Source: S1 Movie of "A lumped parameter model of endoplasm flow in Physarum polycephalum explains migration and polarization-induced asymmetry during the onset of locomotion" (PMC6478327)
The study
The authors film mesoplasmodia, a starvation-induced form of this multinucleate slime mold. These are single units up to about 2 mm² that crawl over agar. The authors analyse motion of the cell edge and flow of the cytoplasm inside, and compare them with an electrical-circuit model. The paper calls the leading part the front and the rear part the uroid.

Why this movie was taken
It is the example recording behind an analysis of edge velocity in one mesoplasmodium. Microplasmodia (strain WT31 x LU898) were starved of glucose in liquid culture, then plated on glucose-deficient agar at room temperature. Mesoplasmodia were recorded during their outward migration. Single panel, greyscale transmitted-light microscopy; no fluorescent marker is described. The exact microscope used for this clip is not stated. The upper and lower ends of the organism lie outside the view. The printed clock (min:sec) runs from 00:00 to 14:26, with distinct images about 2 s apart. Scale bar 200 µm.

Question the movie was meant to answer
How do the edges and interior of a mesoplasmodium move over time, and how do its different regions compare?

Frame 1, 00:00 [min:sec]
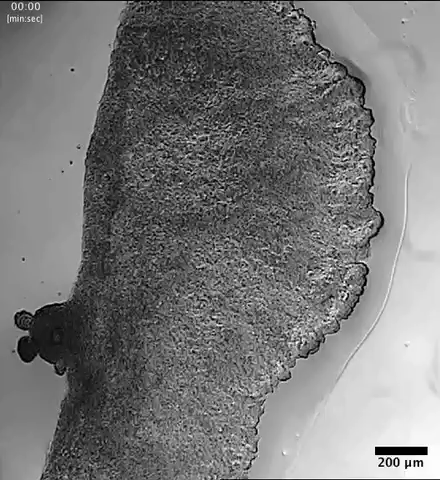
This is one mesoplasmodium, a single giant cell in which many nuclei share undivided cytoplasm. In Physarum generally, a gel-like outer layer (ectoplasm) rich in actin and myosin surrounds fluid endoplasm. Rhythmic contraction of that layer, with calcium oscillations, squeezes the endoplasm back and forth over roughly one to two minutes. Net crawling requires the front to gain more on each outward push than it loses on recoil, while the uroid is drawn in behind. The recording asks how each edge moves and how those movements relate to flow inside.

A single frame cannot show motion, but the cell already looks polarised. Its convex margin is broken into many small rounded lobes, as expected where pressurised endoplasm bulges through a soft cortex, so this is probably the front. The opposite margin is smooth and nearly straight, consistent with a tensed, stiffer uroid cortex. Granular cytoplasm fills the body without an obvious vein network, so flow probably spreads through a broad sheet; darker areas may be thicker or denser. The dark, round-lobed mass at the rear is perhaps unspread or trailing plasmodial material. The thin line ahead of the front probably marks the rim of a slime or fluid film.

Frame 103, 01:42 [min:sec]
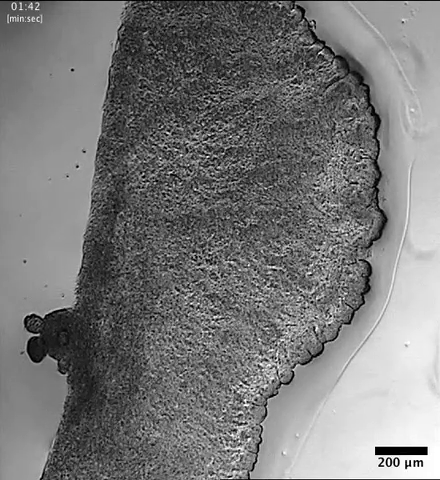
The mesoplasmodium refills its front after a pause, supporting the polarity guessed earlier, while its uroid swings back and then forward. Until about 00:50 the front stalls and the cytoplasm behind it is creased into ridges, as expected of a partly emptied, slack sheet; its dark rims are thinnest near 00:40. The edge then gains 15–23 µm by 01:42, and its lobes swell into rounded bulges separated by clefts. Creases fade unevenly, but the rims thicken within about ten seconds of each other along the whole margin, so the front regions fill nearly in phase. Endoplasm driven forward probably inflates the weaker patches of cortex, while the clefts mark where it is held back.

The uroid first bulges backward, by 22–29 µm next to its attached mass, then recovers. Its turning point travels: the margin is rearmost near 00:22 below the mass, 00:40 just above it and 00:56 higher up. This looks like a wave running along the rear at roughly 20–30 µm/s, probably of actomyosin tension. The mass's outer lobes at first move opposite to the margin, then end 35–39 µm ahead; flow is not resolved.

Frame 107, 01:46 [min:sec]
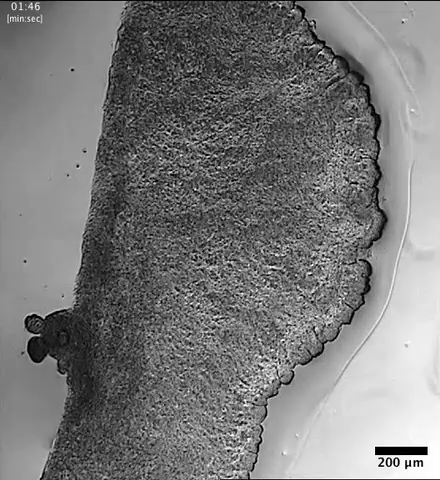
The mesoplasmodium's front holds its shape over these four seconds: the lobes and clefts keep their outlines. That does not mean the contraction cycle has paused. The earlier front advance, roughly 20 µm in 50 s, would carry the edge less than 2 µm in this time, too little to distinguish here from either a slow advance or the turning point before recoil. The uroid is less still: just above its attached mass the margin slips back by about 4–5 µm, so the rear has already begun its next backward swing while the front stays full.

Inside the body, coarse features such as the bright streak behind the lower front lobes keep their place. Much of the visible texture there probably belongs to gel-like ectoplasm, since fast streaming would carry such features away within seconds. Finer endoplasmic flow may continue beneath or between them, unresolved.

The line ahead of the front keeps its position; its faintness varies with a brief change in illumination and says nothing about its composition.

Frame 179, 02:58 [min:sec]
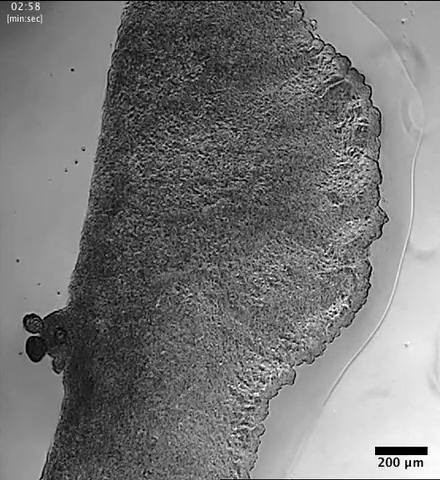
The mesoplasmodium passes into the draining phase of its front cycle: endoplasm probably leaves the front for the body. Through about 02:10 the front lobes stay rounded with thick, dark rims. From about 02:22 they flatten, the rims thin together along the margin, and creases return, as expected of a sheet losing volume. The front outline nevertheless holds to within a few micrometres, apart from a small recoil at the middle notch. Adhesion or a stiffened cortex probably keeps the ground gained, so recoil appears more as thinning than as retreat.

The uroid does not simply mirror this. While the front drains once, the margin above the attached mass swings back by about 02:10, forward by about 02:40 and starts back again; beside the mass it bulges back by about 30 µm between 02:22 and 02:58. Each swing again begins below the mass and passes upward. The rear thus repeats roughly every 70–80 s, whereas the front, last this slack near 00:40, has taken at least 2.3 minutes over one cycle. The two ends therefore seem to run at different rhythms, rather than in simple antiphase.

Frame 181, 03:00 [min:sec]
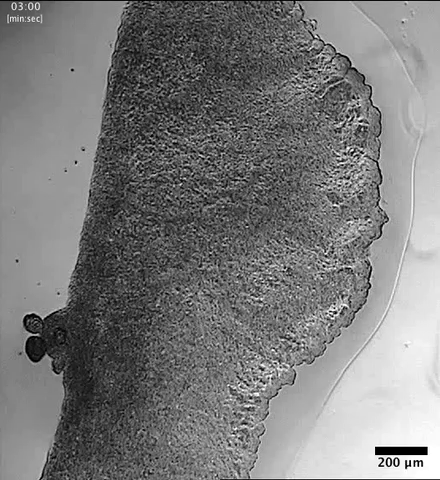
The mesoplasmodium's outline holds over these two seconds. The front lobes, the creases behind them and the mass on the uroid stay in place. At the roughly 0.4 µm/s of the earlier front advance, an edge would move less than 1 µm, so this stillness does not show a pause in either rhythm.

A faint curved streak in the central body and the broad darker areas persist, consistent with ectoplasm that is fixed to the substrate. The finer grain does change, but it changes by a comparable amount over the bare agar, because the movie's compression refreshes here. It therefore cannot be read as moving granules. Endoplasm may well be shuttling between the fixed features, but this interval gives no evidence of its speed or direction.

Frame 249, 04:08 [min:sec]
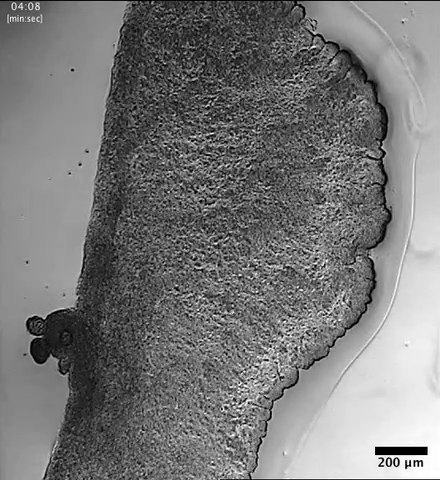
The mesoplasmodium returns to the filling phase of its front cycle. Rims are thinnest near 03:13, then thicken everywhere between about 03:44 and 03:52, the upper front leading by no more than about eight seconds. By 04:08 most lobes are round with thick, dark rims, and the edge has gained roughly 10–25 µm. Creases persist longer behind the lower front than its rim would suggest, so the sheet there perhaps flattens more slowly. Fine grain turns over fastest in the rear and lower body near 03:10–03:25 and at the front near 03:50, so endoplasm is probably surging forward, although no direction is resolved.

The uroid makes another forward stroke, about 30 µm at any one place, that climbs along the margin: it peaks below the mass near 03:28, beside it near 03:44 and higher up near 04:10. The mass's core gains about 20 µm. Some specks close behind it shift too, while a more distant one stays put, so the uroid probably drags adhering slime.

From slackest to slackest (00:40 to 03:13) the front cycle took about 2.5 minutes, while the rear margin beat about twice.

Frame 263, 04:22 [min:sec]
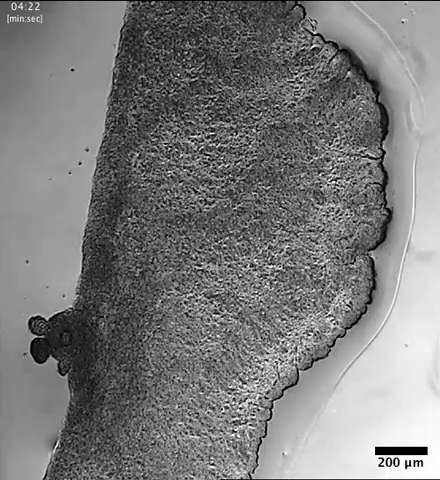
The mesoplasmodium is near the end of front filling. Its lobes stay swollen with thick rims, but the margin gains only a few micrometres, somewhat more at the notch between middle and lower front, and holds elsewhere. The bright, creased patch behind the lower front softens slightly, consistent with endoplasm still entering this part of the sheet. In the upper front the crease running inward from a cleft looks longer, perhaps an early sign of slackening, but the change is small.

The uroid, in contrast, is moving in opposite directions along its length. Over the stretch above the attached mass it slips back by about 10 µm, while below the mass it moves forward by about 7–9 µm, beginning the next stroke. The mass's core stays put and one outer lobe shifts forward by under 10 µm. Dense rear cytoplasm persists, so the rear has not visibly emptied even though its margin keeps oscillating while the front stands almost still.

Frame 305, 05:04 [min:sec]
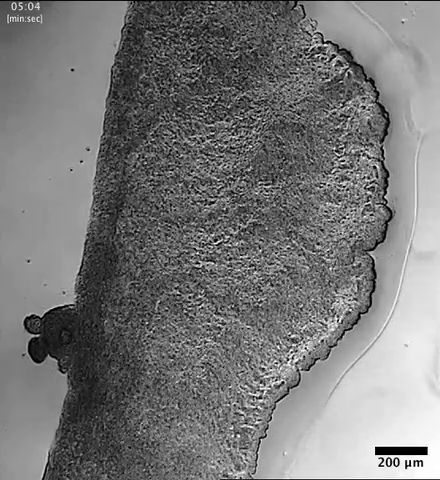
The mesoplasmodium turns from filling to draining. Between about 04:36 and 04:50 creases spread behind the uppermost lobes, confirming the earlier hint of slackening, and by 05:04 they reach the middle front. The rims themselves lose thickness at nearly the same time along the margin, so the spread of creases probably reflects how the sheet buckles more than a large delay between regions. The outline largely holds, so loss again appears as thinning rather than retreat.

The mass on the uroid changes shape: its outer lobes move backward by roughly 10–20 µm by 04:44, then begin to ease forward, while its core stays almost fixed. Endoplasm pushed into it may inflate it, so some of its apparent shuttling is swelling and shrinking rather than towing, implying living, connected plasmodium. The margin below the mass swings back by about 24 µm, while the stretch above moves forward by about 10 µm to a peak near 05:02. This forward stroke comes as the front drains, so rear strokes do not all serve front filling.

Comparable draining began near 02:22–02:30, about 2.5 minutes earlier, matching the filling interval.

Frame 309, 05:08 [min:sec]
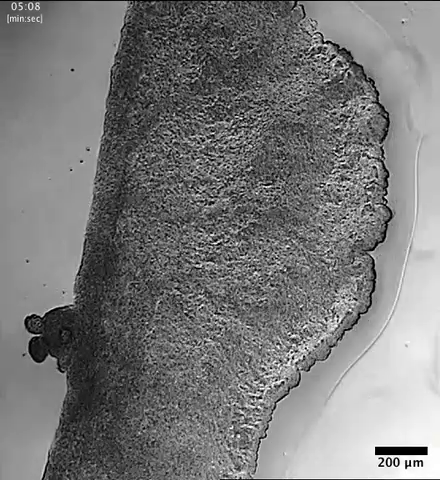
The mesoplasmodium holds its shape as draining continues, with too little change in four seconds to show creases spreading farther. The upper and middle front stay creased, and the lower sheet remains creased behind its narrow rim. No lobe advances or recoils measurably, again suggesting that adhesion or stiff cortex holds the outline while endoplasm leaves.

The outer lobes of the mass on the uroid sit perhaps 2–4 µm closer to the body. That is near the limit of what can be resolved, but its direction matches the forward easing already under way by 05:04. The uroid margin changes by no more than about 4 µm, mostly backward just above the mass. That fits the turning point just after the forward stroke there, rather than a rear that is at rest.

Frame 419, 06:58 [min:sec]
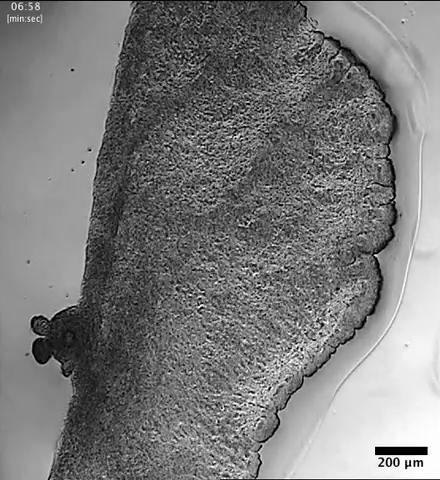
The mesoplasmodium completes its drain and then refills, this time with clear net progress. Rims are thinnest near 05:46 along the whole margin and thicken again around 06:16–06:22, the upper front leading by only about six seconds. The edge ends roughly 24–39 µm ahead. Fine grain turns over fastest in the rear body near 05:45 and at the front near 06:20, again suggesting a forward surge. Rims were last thinnest near 03:13, so this cycle also took about 2.5 minutes.

As neighbouring lobes widen, their margins press together into narrow clefts running inward. Cortex between lobes probably remains anchored while softer patches inflate.

The uroid does not wait for the front. A forward stroke starts below the attached mass near 05:10, peaks there near 05:46 just as the front is emptiest, and reaches the stretch above the mass near 06:14–06:28. The margin then falls back, and below the mass another stroke peaks near 06:46. Net gain is largest beside and below the mass, about 26 µm, and the mass's core advances about 14 µm. Rear shortening therefore begins before front filling in part of the uroid, and could supply some of the first endoplasm.

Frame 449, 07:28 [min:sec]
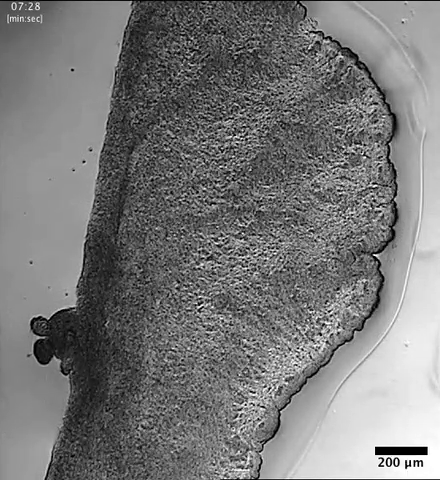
The mesoplasmodium passes from filling into draining, and endoplasm probably returns from the front toward the body. The upper lobes begin losing their thick rims by about 07:12. By 07:28 creases roughen the upper and middle front. The outline holds to within a few micrometres, so loss still appears as thinning. The inward clefts in the middle front also fade, as expected if neighbouring lobes stop pressing together once their pressure falls.

The uroid moves in both directions at once. Its dense border broadens near the attached mass, and the margin just above and below it bulges back by roughly 7–16 µm, consistent with local refilling. Farther up, the margin meanwhile moves forward by up to 10 µm. This is the same rear wave, caught with its backward phase near the mass and its forward phase above. The mass itself has not clearly swollen.

Comparable draining began around 04:36–04:50, about two and a half minutes ago, supporting a steady front period.

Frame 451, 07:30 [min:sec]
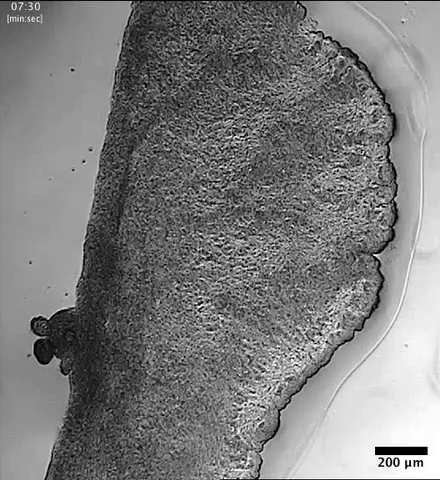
The mesoplasmodium keeps its outline, so this interval extends the draining phase without testing where the endoplasm goes. The front lobes, the creases behind them, the uroid's dense border and its attached mass all stay in place. Two seconds of edge movement at the earlier pace would be under 1 µm, so no pause can be inferred.

A bright fleck beside the dense rear border, a coarse cluster in the central body and a small ring in the lower creased band hold position to within a few micrometres, and probably belong to gelled ectoplasm or its folds. The finer grain between them changes, but the bare agar changes too because the movie's compression refreshes at this point, so it is no evidence of streaming past the anchored layer.

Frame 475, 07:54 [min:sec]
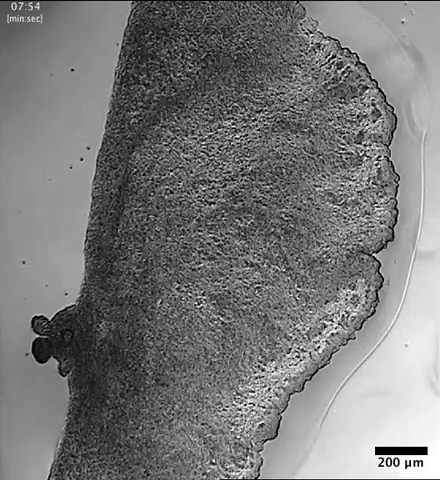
The mesoplasmodium is now well into draining. The rims thin along the whole front at about the same time, around 07:46–07:52, and by 07:54 creases and hollows run inward behind the upper and middle lobes, so this sheet has probably thinned as endoplasm leaves. The outline neither retreats nor gains more than a few micrometres, so edge position again says little about the volume behind it. The lower rim keeps a creased band behind it, and its bulging lowest lobe flattens.

The uroid makes a new stroke while the front empties. Beside the attached mass the margin moves forward by about 14 µm, and below it by more than 20 µm, while the stretch above the mass swings back by roughly 10 µm. So the rear again contracts in one place as it bulges in another, and the front's draining does not simply fill it. Dense cytoplasm spreads forward from the border near the mass and the crease along the border blurs. Specks behind the margin shift back by up to about 25 µm while a more distant one stays put, suggesting flow in the surrounding film or adhering slime that follows with a delay.

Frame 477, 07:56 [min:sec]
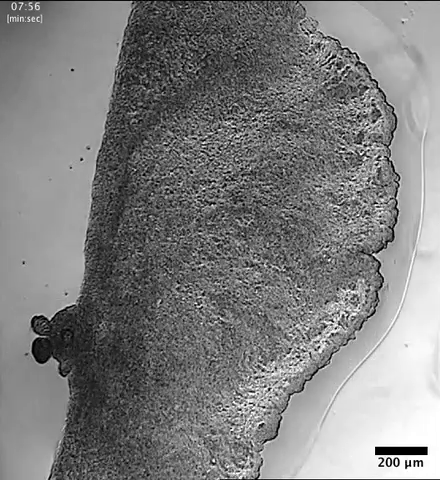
The mesoplasmodium does not visibly change shape over these two seconds, so the draining phase simply continues. The slackened front and the uroid with its attached mass all hold position. At the earlier pace an edge would move less than 1 µm, so this cannot show whether the front is about to recoil or refill.

The lower front does show which material is anchored. Its creased band keeps its pattern almost fold for fold, and a small dark pit in the lowest lobe stays fixed, so both probably belong to gelled ectoplasm. In the body behind that band most of the coarse texture also persists. The finer grain changes no more than in neighbouring intervals, while the illumination shifts slightly, so no streaming or direction can be read.

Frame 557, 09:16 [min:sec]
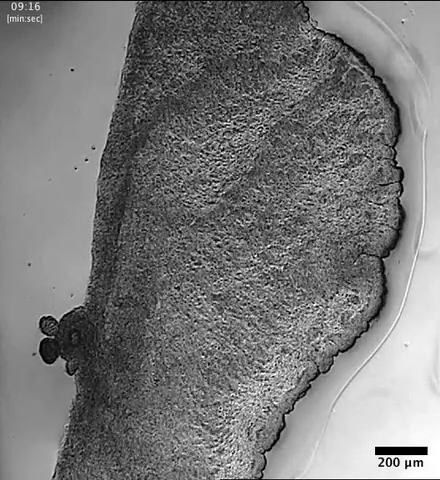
The mesoplasmodium completes another drain and refill, and front and rear both end farther forward. Rims are thinnest near 08:19 and thick again by about 08:48 along the whole margin, the lower front trailing by no more than about eight seconds. By 09:16 the edge has gained roughly 15–25 µm. The uppermost lobes merge into a nearly smooth, swollen rim, whereas neighbouring lobes in the middle front press into clefts again. The lower creased band softens but persists. The two refills began about 2.5 minutes apart.

The uroid beats about twice in this time. Above the attached mass it moves forward by about 10–15 µm by 08:20–08:36, before the front has clearly refilled, slips back slightly, and advances again after about 08:52. Beside the mass it falls back to about 08:32 and then gains some 30 µm by 09:14; the mass, core included, ends 27–32 µm ahead. Only the uppermost rear margin holds until about 08:30 and then follows the front with one slow advance of about 20 µm. Its border crease sharpens again, as expected if endoplasm leaves and the cortex refolds.

A dark diagonal line now separates coarse from finer texture behind the upper front, possibly a fold between differently contracting regions.

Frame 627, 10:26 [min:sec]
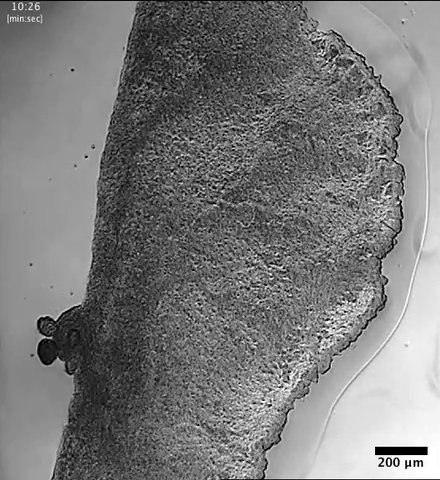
The mesoplasmodium drains its front again, and endoplasm probably shifts back into the body. Creasing starts near the upper lobes by about 09:40, but the rims thin together along the margin around 10:16–10:22. By 10:26 the rim is thin and finely scalloped, with hollows behind it, as expected of cortex crumpling when pressure falls. The outline mostly holds; the middle front recoils by roughly 7–10 µm, a small true retreat, and the lower front stays level while its creased band sharpens. Comparable thinning was near 07:50, 2.5 minutes earlier.

One middle-front cleft first extends inward around a dense, curled patch, clearest from 09:28 to 09:52, then fades. Neighbouring lobes probably squeezed this anchored cytoplasm until their pressure dropped.

The uroid completes a whole beat while the front only drains: the margin above the attached mass peaks forward near 09:30, falls back until about 10:06, and is moving forward again by 10:26. The border crease dissolves as dense cytoplasm broadens across the rear, and the mass's lobes slip back roughly 10 µm. The diagonal line behind the upper front also fades, so it was a transient fold rather than a lasting boundary.

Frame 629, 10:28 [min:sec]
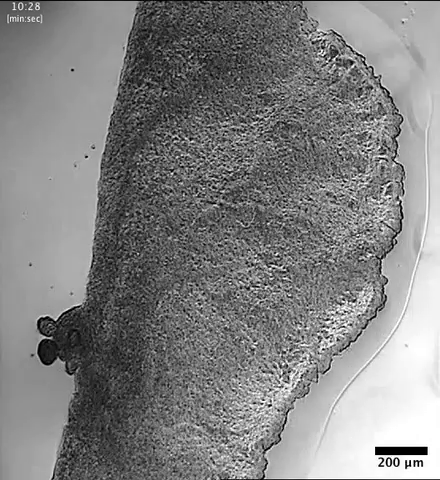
The mesoplasmodium keeps its shape over these two seconds, so draining neither visibly advances nor reverses. The finely scalloped upper and middle rim, the hollows behind it, and the uroid with its attached mass all hold position. At the pace of earlier advances an edge would move less than 1 µm, so this stillness cannot distinguish continued draining from the turn toward refilling.

In the lower front, the creased band keeps its folds and the small angular lobe at its margin keeps its corners. Both therefore probably belong to gelled, anchored ectoplasm. Farther inside, coarse streaks and most of the fine grain persist as well as they do in neighbouring intervals, while the illumination brightens. Endoplasm may still be moving past that fixed layer, but nothing here reports its speed or direction.

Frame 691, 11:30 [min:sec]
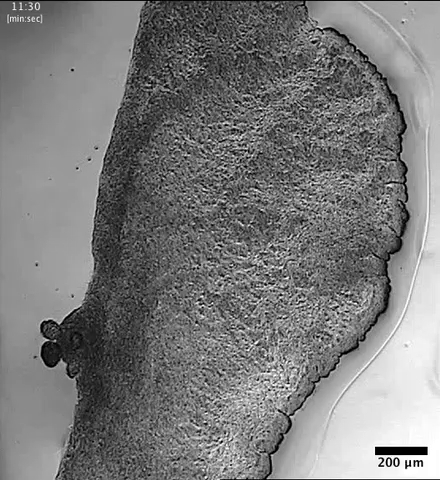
The mesoplasmodium turns from draining to another refill, and its front fills evenly. The upper hollows and the lower creased band both fade between about 10:38 and 11:00, rims pass their thinnest near 10:48, and they thicken everywhere within about six seconds of 11:13. Front regions have stayed this close in every refill, so there is no need to suppose that their coupling has changed. The edge gains roughly 12–29 µm, most in the middle front.

Clefts reopen as lobes round up, from about 11:00. At least one forms where a faint crease had survived draining, supporting lasting anchorage of the cortex there.

The uroid's regions again differ. Its upper end and the margin below the mass advance by about 25–30 µm with the front. The stretch above the mass had already peaked near 10:45 and falls back by up to about 20 µm by 11:22, ending level or slightly behind. The mass's core gains about 6 µm and its lobes 7–11 µm. Cytoplasm near the mass stays dense, so that region has not clearly emptied. Thick rims last returned near 08:48, giving a cycle of about two and a half minutes.

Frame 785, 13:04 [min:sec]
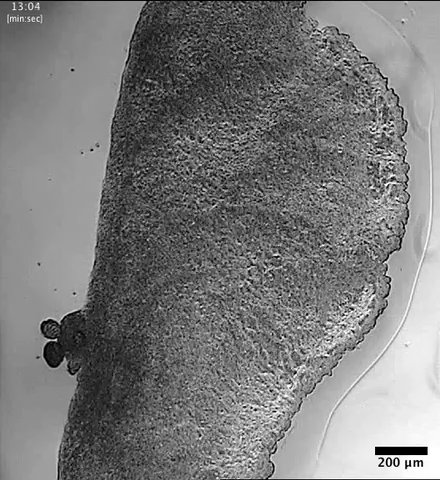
The mesoplasmodium tops up its front, then drains the whole margin together, as in earlier cycles. Thick rims persist until about 12:00; they thin along all regions around 12:40–12:48. By 13:04 even the lower front is finely scalloped ahead of a sharp creased band. The edge holds or gains a few micrometres despite the thinning.

The middle-front cleft again lengthens beside a dense patch until 12:00, then fades, consistent with recurrent squeezing at one anchored site.

The uroid shows both its rhythms. Its upper end and the margin below the mass end about 16 and 28 µm farther back, consistent with endoplasm returning there, and the border crease dissolves. Between them, the stretch above the mass makes a forward stroke peaking near 12:02, slips back to about 12:36 and moves forward again, ending roughly 15–18 µm ahead. The mass barely swells. Nearby specks cluster and slide mostly along the margin, suggesting flow in the surrounding film rather than simple towing. Comparable thinning was near 10:20, just under two and a half minutes earlier.

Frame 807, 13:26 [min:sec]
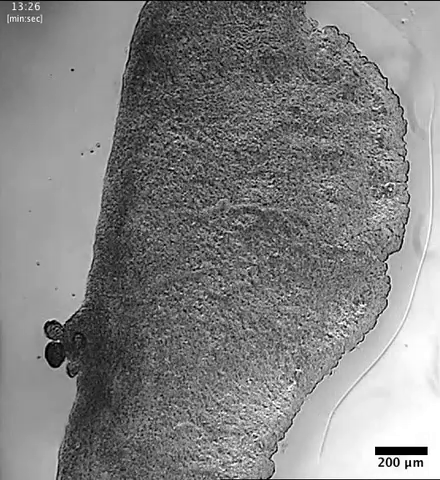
The mesoplasmodium turns from draining to refilling, and endoplasm probably begins to flow back under its front before the edge advances. Upper-front hollows shrink from about 13:12 and the lower creased band softens by 13:20, nearly together, and the rims pass their thinnest near 13:17. Scallops begin to smooth, but the outline gains only a few micrometres: this is early filling. Rims were last thinnest near 10:48, again two and a half minutes earlier.

The uroid is already shortening in places. Below the attached mass the margin has moved forward by about 4–15 µm, and toward its upper end by up to 14 µm, whereas just above the mass it bulges back by about 7–8 µm. The rear stroke is thus under way before the front edge moves. The mass's upper lobe moves about 10 µm forward and its core looks paler and broader, blending into the body, most simply because the margin beside it is bulging out around it.

A curved line sharpens across the central body from about 13:16, probably a fold where neighbouring regions fill or contract differently, like the earlier transient diagonal one.

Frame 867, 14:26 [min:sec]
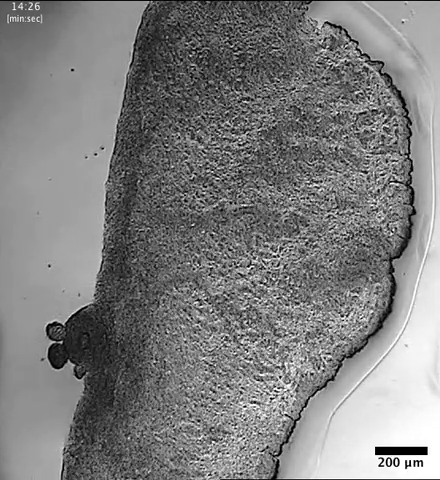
The mesoplasmodium completes its refill, with front and rear both ending farther forward. Rims thicken along the margin within about eight seconds of 13:48 and are thick everywhere by 14:06, as endoplasm probably pressurises the lobes. The margin gains roughly 15–20 µm over much of its length and about 30 µm along the lowest front. Its creased band softens while a dense patch gathers behind the middle cleft.

The uroid's stroke climbs along the margin once more. Below the attached mass it peaks near 13:56, about 30–40 µm ahead, and then falls back by 10–20 µm. Just above the mass it is rearmost only near 13:28–13:40 and then gains about 33–38 µm, while the uppermost margin gains about 16 µm. Part of the rear therefore shortens as the front begins to fill, and part of it later. Nearby specks follow unevenly. The mass's core reappears as a dark dome and gains about 20 µm while its outer lobes move only about 10 µm, because the surrounding margin retracts and exposes it.

Thick rims last returned near 11:20, again just over two and a half minutes earlier. The central curved line fades, consistent with a transient fold.

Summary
This mesoplasmodium crawls with two rhythms: a slow one at the front and a faster one along much of the uroid. In Physarum generally, actomyosin and calcium oscillations drive contraction; neither is visible here. The front fills and drains every 2.5 minutes with little variation (rims thinnest near 00:40, 03:13, 05:46, 08:19, 10:48 and 13:17). During filling, lobes swell, rims thicken and the edge gains 10–40 µm. During draining, rims thin and creases return, but the edge retreats by no more than about 15 µm, so the front ratchets, probably through adhesion or stiff cortex. All front regions stay within about ten seconds of each other. The uroid above the attached mass swings back and forth every 70 s or so, about twice per front cycle; elsewhere the rear mixes this beat with the slow one, and its upper end mostly follows the slow one. Over the movie the front gained about 140 µm (nearly 10 µm/min) and the uroid about 45–95 µm. Mesoplasmodia are known to reach 17 µm/min (PMC6820597).

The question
The movie answers the part about edges well. Front and uroid differ in period, coordination and shape of motion: the front advances in synchronous steps and holds them, whereas the uroid oscillates by 20–40 µm and creeps forward. Comparing 04:08 with 05:04 shows it: the front fills and begins to drain once while the rear margin completes about one beat. The visible strip also widened by roughly 50 µm, unevenly. The interior is less clear. Coarse texture in the body barely moves relative to the agar. Fine grain turns over fastest in the rear body when the front is emptiest and at the front about half a minute later, which fits a forward surge of endoplasm, but no flow direction could be tracked, and grain changes over a single two-second step are partly compression. The hidden ends prevent a full volume balance, and circuit behaviour cannot be tested by eye.

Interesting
1. The uroid beats about twice as fast as the front, but slightly more than twice, so the two slip in phase: rear strokes above the mass coincide with front filling early on and come before it later. Perhaps the rear cortex has its own oscillator, or the long, soft front fills too slowly to follow every stroke. The two periods are certain, the cause is a guess. Calcium imaging at both ends, or cutting the front from the rear, would help.

2. Each rear stroke starts below the attached mass and climbs the margin at roughly 20–30 µm/s, while the front acts almost as one. Contraction waves that travel forward are known in smaller Physarum (PMC6688797); here the visible wave runs along the rear edge. The wave is certain; whether it carries endoplasm is not. Whole-cell imaging with height or calcium would show its source.

3. Only a rear strip about 200 µm deep is drawn forward, with the swings fading inward, while the body's texture stays nearly fixed and the front adds new area. The cell probably anchors its gel in the middle, lays down cortex ahead and pulls it up behind. The pattern is fairly certain, the adhesion inferred. Traction-force imaging and labelled actin would test it.

